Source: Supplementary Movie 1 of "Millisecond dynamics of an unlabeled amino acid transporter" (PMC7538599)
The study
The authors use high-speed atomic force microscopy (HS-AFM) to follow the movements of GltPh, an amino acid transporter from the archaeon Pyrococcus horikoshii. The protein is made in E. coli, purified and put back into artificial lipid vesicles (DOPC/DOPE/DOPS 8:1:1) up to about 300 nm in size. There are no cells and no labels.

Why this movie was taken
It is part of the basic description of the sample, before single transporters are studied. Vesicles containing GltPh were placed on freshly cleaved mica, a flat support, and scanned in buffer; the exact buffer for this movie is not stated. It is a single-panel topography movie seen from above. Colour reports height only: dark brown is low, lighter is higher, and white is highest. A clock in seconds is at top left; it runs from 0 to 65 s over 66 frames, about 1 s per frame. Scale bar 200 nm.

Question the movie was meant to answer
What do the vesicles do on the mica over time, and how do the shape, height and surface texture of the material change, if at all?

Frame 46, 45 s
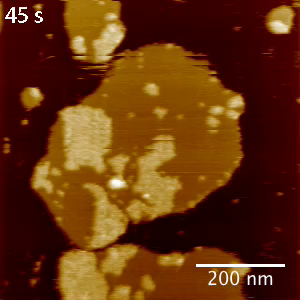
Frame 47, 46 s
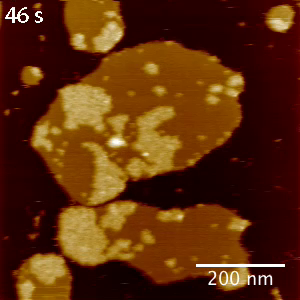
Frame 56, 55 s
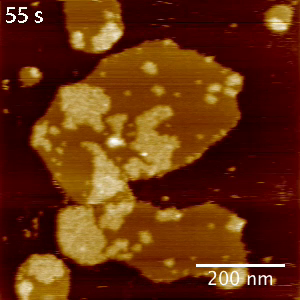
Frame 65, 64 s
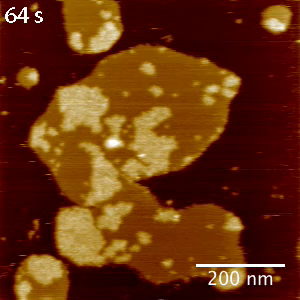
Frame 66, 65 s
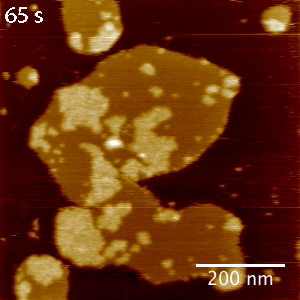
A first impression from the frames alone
Merging draws lipid from the opposite rim of the patch, with areas nearly balanced. Seen: a bridge at lipid height appears at clock 53. In the same second the far rim begins to withdraw, and by clock 64 the area lost from the far and upper margins roughly matches the area the bridge gained (estimates in my notes). The plateaus between keep their outlines. Known: bilayer on mica is fluid and an open rim costs energy. Inference: filling the corner shortens total rim, and the patch behaves as a nearly inextensible two-dimensional fluid that transmits the pull across its width around solid protein obstacles. If so, patch merging could serve as a nanoscale flow or edge-tension measurement without labels.

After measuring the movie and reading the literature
Joining membrane sheets fill notch, distant rims retreat
When two flat membrane sheets on mica joined, the notch between them filled while bare rims 255-341 nm away pulled back by about 83% of that area, and the large protein islands in between stayed put.

Two flat membrane sheets lie almost touching on mica, each a bilayer carrying islands packed with GltPh. In frame 54 (clock 53) a strip at lipid height joins them and spreads into the notch. The reader noticed distant rims shrinking meanwhile. That is right, in one merger of one available.

After alignment on the protein islands, the notch gains about 3,880 nm2, while the right rim loses 1,490 and the upper rim 1,710, centred 255 and 341 nm away. Thresholds and a simpler alignment agree. Large islands stay still to about 1 nm in x after drift. The joined sheets keep their area while their rim shortens by about 5%.

Several results narrow the claim. The right rim starts with the bridge, but the upper rim lags 4-5 s. The upper-right margin had also retreated at clock 26-43, at a similar rate, with no bridge; it then stood still at clock 46-52. About 15% of the area is unaccounted for. So distant retreat is not peculiar to mergers, and the merger as its cause rests on a single event.

Movie 2 gives a related event, not a second merger of separate sheets. A collapsed vesicle and its adjoining lipid lobe leave a notch; between clock 30 and 37 it fills and the lobe's far side retreats. The patch, wholly in view, keeps its area within about 3.5% while its rim shortens by 10%. Here the far rim moved first. A neighbour's right rim stays within 2%, although its concave lower corner slowly fills.

The best explanation is edge tension on a fluid sheet of nearly fixed area. As a test, I compared rim movement with local curvature. On bare rims, convex parts retreated and concave parts advanced in three of three active windows, and not clearly in two quiet ones; only one of the three is significant alone. Protein-backed convex rims barely moved, as pinning would predict, but the spreads overlap. Edge energy, flow and pinning remain inferred. Streaks cross the gap just before joining, so the tip may have triggered it. Rotated scans and reduced force were not available.

The paper reports fusion into larger patches and fluidity; the text, Fig. 1 and legend read do not describe the rim response. PMC9097520 already states that merging shortens costly edge. What remains new is a resolved nanometre-scale case with its area balance. It does not yet make a tension meter.

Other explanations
1. Ongoing rounding independent of the merger (about 0.2 for Movie 1). For: upper-right margin retreated at a similar rate at clock 26-43; upper rim lags the bridge. Against: still at clock 46-52; right rim had not retreated before; the right rim resumes with the bridge. Same physics either way.

2. Tip sweeping as main cause (about 0.08). For: streaks cross the gap at clock 51-53 and the right rim in several frames. Against: the bridge front and right rim move in opposite directions along the fast axis; the neighbour's right rim in Movie 2 is still; displacement follows curvature in sign. Tip as trigger of the joining remains open (about 0.4, inference).

3. Drift, distortion or threshold (about 0.02). Against: two alignments, three thresholds, localised arcs. For: the top-right control drifts by +530 nm2.

4. Extra lipid from the lower patch or another store (partial, about 0.1). For: 15% unbalanced. Against: measured lower-patch rims lose nothing, but part is under the scale bar or outside the frame.

5. Independent loss to and gain from solution (about 0.03). Against: area conserved in both movies.

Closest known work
Nearest opened: PMC9097520 (by keyword). Supported lipid and polymer patches; says adjacent patches are expected to merge because this shortens costly membrane edge and gains adhesion. Same driving force. Left as new here: time-resolved area balance, retreat of distant rims, and protein-backed rims that barely move.

PMC7538599 (source, by keyword): same movies; reports fusion and fluidity, not the rim response.

PMC5449048 (review, by keyword): patches fuse with each other; immobile proteins obstruct lipid in supported bilayers. No distant-rim retreat in the passages read.

PMC10673007 (drop-coalescence review, opening only, a check, not opened): bridge growth driven by surface tension; analogue, not membrane.

Older AFM/QCM-D studies of bilayer formation on mica are a lead from memory; searches did not return them, so prior description there is not excluded.

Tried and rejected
Translation-only alignment: same bridge and rim result, but left rim appears to lose 610 nm2, so part of the balance depends on the alignment model. Lower-patch bottom gain (+1,020; +615 translation-only) not used: varies by over 1,000 nm2 between frames and lies far from the landmarks. Whole-patch contraction rejected: large plateaus move with isolated patches. Movie 2 perimeter at threshold 0.6 and Movie 1 perimeters before the join discarded as unstable. My earlier 'constant within 2%' for Movie 2 compared end points; the full range is about 3.5%. Curvature test: individually significant in only 1 of 3 active windows on bare rim. First landmark script crashed, rerun.

